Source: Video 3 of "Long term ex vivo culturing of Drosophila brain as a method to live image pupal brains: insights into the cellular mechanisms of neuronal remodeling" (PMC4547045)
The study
The authors develop a way to keep whole brains dissected from Drosophila pupae in culture for many hours, so that neurons deep in the brain, hidden in the living pupa by the case and opaque fat bodies, can be filmed. They use the γ neurons of the mushroom body, whose axons have a dorsal and a medial branch, as the test case.

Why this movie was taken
It is the two-photon time-lapse of a brain without the EcR-DN transgene used in another movie. The driver 201Y-Gal4 expresses mCD8-GFP, a membrane-bound GFP, in the γ neurons (shown in grey; it outlines their membranes). The brain was dissected at 6.5 h after puparium formation, held in low-melting agarose in culture medium, and imaged for 12 h, one z-stack every 10 min, each shown as a projection. The first frame is a title card; the printed clock gives time in culture (h:min). One panel; no scale is given.

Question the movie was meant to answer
What happens to the labelled γ neurons and their axon lobes over 12 h in culture, and can they be followed throughout by two-photon imaging?

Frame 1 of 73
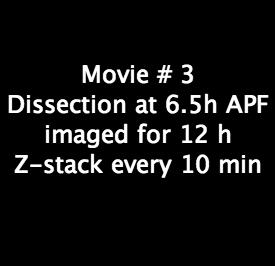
The mushroom body γ neurons are being followed through the stage when they normally dismantle their larval connections. Each sends dendrites into the calyx, near its cell body, and an axon down the peduncle that splits into a dorsal and a medial branch; bundled together, these branches form the two lobes.

In the intact pupa, other work shows that ecdysone, acting through the receptor EcR-B1, starts a cell-autonomous pruning programme. TGF-β signalling raises EcR-B1 beforehand. Microtubules break down, dendrites and both axon branches fragment, and glia infiltrate the lobes and engulf debris. The cell bodies and peduncle axons survive, and adult-specific medial axons grow later. Axon pruning is largely complete by about 18 h after puparium formation (APF).

Dissection at 6.5 h APF plus 12 h of culture would span that window, to about 18.5 h APF, if development keeps its normal pace. Without EcR-DN, these neurons should be competent to prune, so the test is whether the explanted brain still carries pruning out. mCD8-GFP reports neuronal membrane, so its loss from the lobes while peduncle and somata persist would favour pruning over general death or bleaching.

This title card shows no tissue; at 6.5 h the lobes are expected to be still largely intact, with dendrite pruning probably under way.

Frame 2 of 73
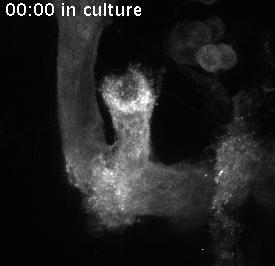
At the start of culture the γ neurons still hold their larval axon architecture, which gives the baseline for pruning. mCD8-GFP fills a thick tract, most likely the peduncle, that runs down to the branch region. From there the bundled axons form a short dorsal lobe and a medial lobe reaching toward the midline. Both lobes have continuous outlines, so bulk fragmentation has not occurred. The granular membrane signal at the branch region and dorsal tip could be dense terminals and varicosities, or very early blebbing; one time point cannot separate these.

The dorsal tip labels strongly around a dimmer core, probably where γ axons surround unlabelled or weakly labelled axons such as α′/β′. The dimmer medial lobe is not evidence of axon loss, since depth and axon packing also affect signal. The few large, round somata dorsal to the medial lobe are probably other 201Y-positive cells. The main γ cell bodies and calyx are not evident, so dendrite pruning cannot be judged here.

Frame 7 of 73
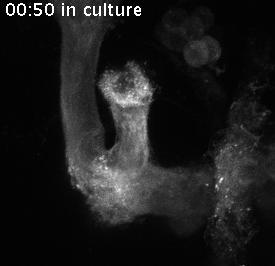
The γ axons keep both larval branches through the first 50 minutes, to roughly 7.3 h APF if development keeps pace. The dorsal lobe stays continuous from branch region to tip, and the medial lobe still reaches toward the midline, so bulk fragmentation has not begun. Earlier steps such as microtubule breakdown could be under way without changing the membrane outline that mCD8-GFP reports.

One small local change persists: a dark pocket opens at the medial edge of the dorsal tip by about 20 minutes and remains. Other work finds spherical holes in the γ lobes at 6 h APF, filled by infiltrating astrocyte processes (PMC3897647). This pocket could be one of them, or a gap between axons; glia are not labelled here, so this is a guess.

Both lobes and the branch region dim by roughly 15% while the peduncle holds steady, so bleaching alone does not explain it. Local membrane loss is possible, but the explant is also turning: the dorsal shaft already looks slightly longer in projection, the somata shift relative to the lobes, and more fine processes appear near the midline.

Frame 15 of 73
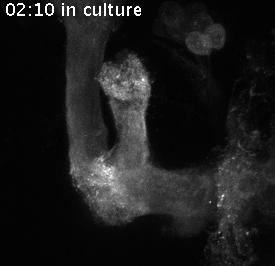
The γ axons are still physically continuous at 2 h 10 min, nominally about 8.7 h APF, but the dorsal tip is reorganising. Its smooth rim around a dim core breaks up mainly between 1 h and 1 h 30 min, and by the end the tip is a coarser, more evenly speckled cap with a dimmer band just beneath it. mCD8-GFP membrane gathering into puncta there would fit terminals swelling into varicosities or starting to bleb, an early step of pruning. However, the explant also turns, since the dorsal shaft now looks nearly a fifth longer in projection than at the start and the somata turn relative to each other, so a changed viewing angle could fill in the core. In another brain of this study whose lobes do not visibly prune, the rim and core stay recognisable, so the speckling is not simply what culture does to this tip.

The dorsal shaft dims by about a fifth while the peduncle holds, but it remains one unbroken bundle, and the medial lobe still reaches toward the midline. Axons have therefore not fragmented in bulk, and the peduncle and somata persist, with no sign of general cell death.

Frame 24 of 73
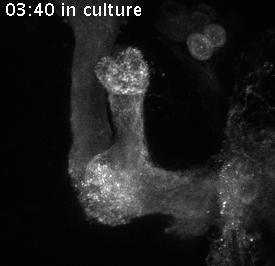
The γ axons are probably entering early membrane breakdown at the dorsal tip and branch region, while their shafts still hold together. By 3 h 40 min, nominally about 10.2 h APF, mCD8-GFP at the tip has gathered into somewhat coarser puncta. The tip ends abruptly at a smoother shaft, and its apical notch has deepened into a cleft between two rounded masses. The branch region becomes granular over a wider area. Membrane blebbing after cytoskeletal loss would fit, and glia could be wedging into the cleft, but neither microtubules nor glia are labelled. The dorsal lobe keeps lengthening in projection, its shaft now looking about a quarter to a third longer than at the start, and the somata brighten, so a slow tilt accompanies the whole change and may add contrast and deepen the cleft.

A lone punctum appears medial to the tip at 3 h 30 min and persists; it could be a shed fragment or another neuron's varicosity. The dorsal shaft is unbroken. The medial lobe, streakier but brighter relative to the peduncle, still spans toward the midline, so pruning has not yet removed either branch.

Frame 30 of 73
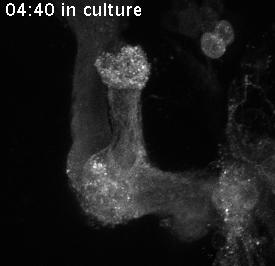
The γ axon bundles appear to be loosening rather than breaking by 4 h 40 min, nominally about 11.2 h APF. The dorsal shaft, fairly uniform before, increasingly resolves into lengthwise strands with dark gaps between them, and in the last 10 to 20 minutes a dim oval pocket appears at its base, beside the branch region. Thinning of some γ axons would fit, as would glia or unlabelled axons spreading the bundle, but the shaft is also still lengthening in projection, and a changed viewing angle could expose such gaps.

The dorsal tip stays densely punctate and full-sized, so its terminals are not yet being cleared. At the branch region the brightest patch of puncta shrinks. The medial lobe brightens briefly around 4 h and then falls back by a similar amount, which looks like focus or angle rather than axon loss; the peduncle also dims slightly over the interval.

The lone punctum drifts medially together with the somata, suggesting tissue movement rather than transport by a cell. Near the midline a thin membrane ring, nearly twice as wide as a soma, becomes faintly outlined by about 4 h 30 min; a swollen cell or bleb is possible. Both branches remain connected, so pruning is still at most in its early steps.

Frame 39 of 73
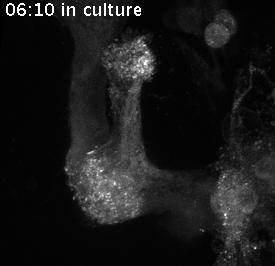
The γ neurons now show the clearest signs so far of pruning in the dorsal branch. By 6 h 10 min, nominally about 12.7 h APF, the lateral side of the dorsal shaft has gone from continuous strands to a faint, sparse web of beaded threads, mostly after 5 h 30 min, leaving a narrower, smooth bundle along the medial side. mCD8-GFP at the tip resolves into coarser puncta separated by dark gaps, and its once sharp margin frays. Axon membrane is probably beading, and some axons breaking, without the pieces having been cleared; glial engulfment could be opening the gaps, but glia are unlabelled.

The branch region also becomes coarsely punctate. The medial lobe fades by roughly a third while the peduncle loses much less, favouring local membrane loss, though a depth change could contribute. The dorsal shaft keeps lengthening in projection as the tip moves dorsally, so tilt may exaggerate the thinning, but would not readily turn smooth strands into a beaded web on one side only. The peduncle and somata persist, arguing against general death. The loosening noted earlier may therefore have been the start of this breakdown.

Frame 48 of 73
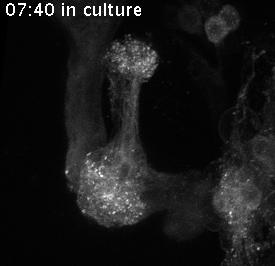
The γ axons keep thinning along the dorsal shaft, while their terminal membrane stays in place. By 7 h 40 min, nominally about 14.2 h APF, the medial bundle has gradually narrowed and resolved into a few lengthwise strands, and the lateral web has become sparser but still reaches the tip. At least some membrane continuity therefore survives on that side. Individual axons are probably being lost at different times, since uniform breakup would not leave intact strands beside gaps.

The dorsal tip stays nearly full-sized and densely punctate, so any fragments there have not been cleared, perhaps because glial engulfment lags. A small dark pocket becomes distinct in the branch region from about 7 h, possibly a glial process or a gap between axons.

The medial lobe fades little more than the peduncle in this interval and is still traceable. Near the midline, the thin membrane ring sharpens and shifts laterally, possibly a swollen labelled cell or bleb, and so a hint of local explant stress. The peduncle and other somata remain intact, arguing against widespread death.

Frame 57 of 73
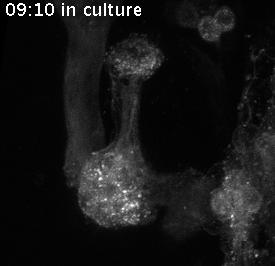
The γ axons have probably moved from thinning to fragmentation, with local loss of terminal membrane now beginning. By 9 h 10 min, nominally about 15.7 h APF, the dorsal tip has dimmed while the peduncle changes little. From about 8 h 30 min its upper part empties into a dim core, leaving puncta mainly along the base and medial rim, inside a frayed margin. Clearance by glia would fit. A tilt re-exposing a core of weakly labelled axons like the one seen at the start is also possible, although the dorsal shaft has stopped lengthening in projection.

The medial lobe, already faint, loses its smooth dorsal edge between about 8 h 10 min and 8 h 30 min and turns granular, as expected if its axons are breaking up. Branch-region puncta grow coarser, probably merging or rounding debris. The shaft's medial strands persist, so dorsal pruning is incomplete.

The branch-region pocket fades by about 8 h 10 min, so it was not a lasting gap. Near the midline a fine process becomes beaded and the thin membrane ring shrinks until little is left by 9 h 10 min. The two dorsal somata keep their outlines, but their label turns speckled from about 8 h. Culture stress could explain these changes.

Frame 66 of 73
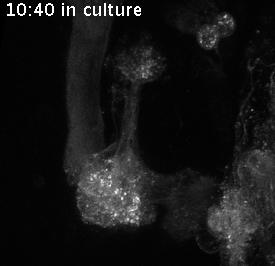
The γ neurons are probably now losing dorsal terminal membrane, not merely rearranging it. By 10 h 40 min, nominally about 17.2 h APF, the tip has shrunk and dimmed as its apical and lateral parts fade to a faint halo, mostly after 9 h 40 min, leaving puncta near the shaft. Because the rim fades too while the peduncle holds its brightness, a tilt re-exposing a hollow core explains this less well than fragmentation and clearance, although glia are unlabelled.

The shaft loses further signal and its lateral web thins to a few threads and beads, but a medial bundle still reaches the tip. The medial lobe remains a faint, granular haze. In intact pupae fragmentation is essentially complete by 18 h APF, with astrocytes still surrounding fragments then (PMC3897647). Leftover puncta are therefore expected at this age; the unbroken strands are what suggest the explant lags.

The peduncle persists. The two dorsal somata keep their outlines while their label becomes more coarsely granular, and in one it gathers into a bright clump by about 10 h 20 min, perhaps through mCD8-GFP entering internal compartments or culture stress. At the ventral edge of the medial lobe, beside the midline, a second thin membrane ring grows as the earlier, more dorsal one disappears, so cell health is less certain there.

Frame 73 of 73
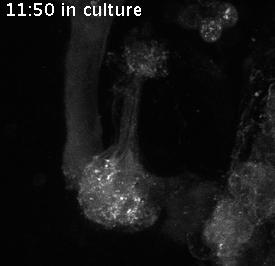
The γ neurons end the movie with pruning well advanced but unfinished, and visible loss has slowed. At 11 h 50 min, nominally about 18.3 h APF, the dorsal tip is a small, dim, ragged cluster of puncta that has lost its brighter patch beside the shaft but otherwise dims only slightly in this last interval, as expected if fragmented terminals remain to be cleared. The lateral threads hardly change, and two or three strands of the medial bundle still join tip to branch region. These may be late-pruning γ axons or other 201Y-positive axons.

The medial lobe stays a faint haze without a clear further loss, while tissue near the midline shifts. The peduncle persists, and the branch region keeps its coarse puncta, perhaps uncleared debris. The bright clump in one dorsal soma comes and goes, and the membrane ring beside the medial lobe is still present, so culture stress remains possible.

Overall, the lobes could be followed for nearly 12 h. The selective loss of the dorsal lobe beside a lasting peduncle favours pruning, probably slower than in the pupa; a brain in this study whose lobes do not visibly prune keeps dorsal lobe and peduncle in step. Glial clearance remains inferred, and no adult axon regrowth is evident.

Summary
Mushroom body γ neurons remodel by dismantling their larval dendrites and both axon branches while keeping their somata and peduncle axons. Other work shows that ecdysone, acting through EcR-B1, starts this programme and that glia, mainly astrocytes, clear the debris (PMC3897647).

Here the γ axons kept continuous dorsal and medial lobes for about the first 4 h in culture, although mCD8-GFP at the dorsal tip gathered into puncta from about 1 h to 3 h 40 min. The dorsal shaft loosened into strands by 4 h 40 min, and its lateral side became a sparse, beaded web after 5 h 30 min. The medial lobe faded mainly between 4 h and 6 h 10 min, then frayed and turned granular around 8 h 10 min to 8 h 30 min. The dorsal tip kept nearly its full outline to 7 h 40 min, dimmed by 9 h 10 min, shrank mostly by 10 h 40 min, and then changed little to 11 h 50 min. A few shaft strands, the branch region and the peduncle remained. This selective loss fits pruning, probably slower than in the pupa; glial clearance and the molecular trigger were not visible.

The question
The movie answers this partly. The peduncle and dorsal lobe could be followed throughout, from intact lobes at 2 h 10 min (frame 15), through loosening (frame 30) and tip loss (frame 57), to a thin shaft and small tip at 11 h 50 min (frame 73). The explant therefore appears to carry out substantial, incomplete pruning. Two other brains in the study help. In Movie 2, filmed from 7 h APF, the same order recurs: the shaft thins to a medial strand, the tip shrinks later, and the branch region stays bright. In Movie 4, probably the EcR-DN brain although its title card gives no genotype, both lobes stay whole for nearly 12 h and dim only in step with the peduncle, so culture and bleaching alone do not produce the loss.

The medial lobe is less certain. It was dim from the start, brightened briefly near 4 h, and over the whole movie lost only moderately more than the peduncle, which itself dimmed by about a third. The brain also tilted steadily, so that the dorsal shaft looked about three quarters longer by 8 h, which spreads and thins its label. Main γ somata and dendrites were not identifiable, and single axons were not resolved.

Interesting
1. The dorsal shaft thins hours before the tip shrinks (frames 30 to 73), and Movie 2 shows the same order. Axons may break along the shaft first, leaving terminals to be cleared later. Fairly sure of the order, less of the cause; sparse single-cell labelling with a glial membrane marker would test it.

2. The shaft's lateral side thins first, while medial strands persist. Movie 2 repeats this, so tilt of one explant is unlikely to create it. Pruning could follow axon birth order or glial access, or the strands could be other 201Y-positive axons; birth-dated clones and a more γ-restricted driver would separate these.

3. The branch region becomes a rounded, coarsely punctate mass that keeps its label as the dorsal lobe is lost (frames 57 and 73). It could hold debris, retracted membrane or endocytic compartments. Low confidence in which, since the dorsal somata also turn speckled from about 8 h and two thin membrane rings form near the midline, perhaps from culture stress. Endosomal and lysosomal markers, and fixed brains from matched intact pupae, would help.

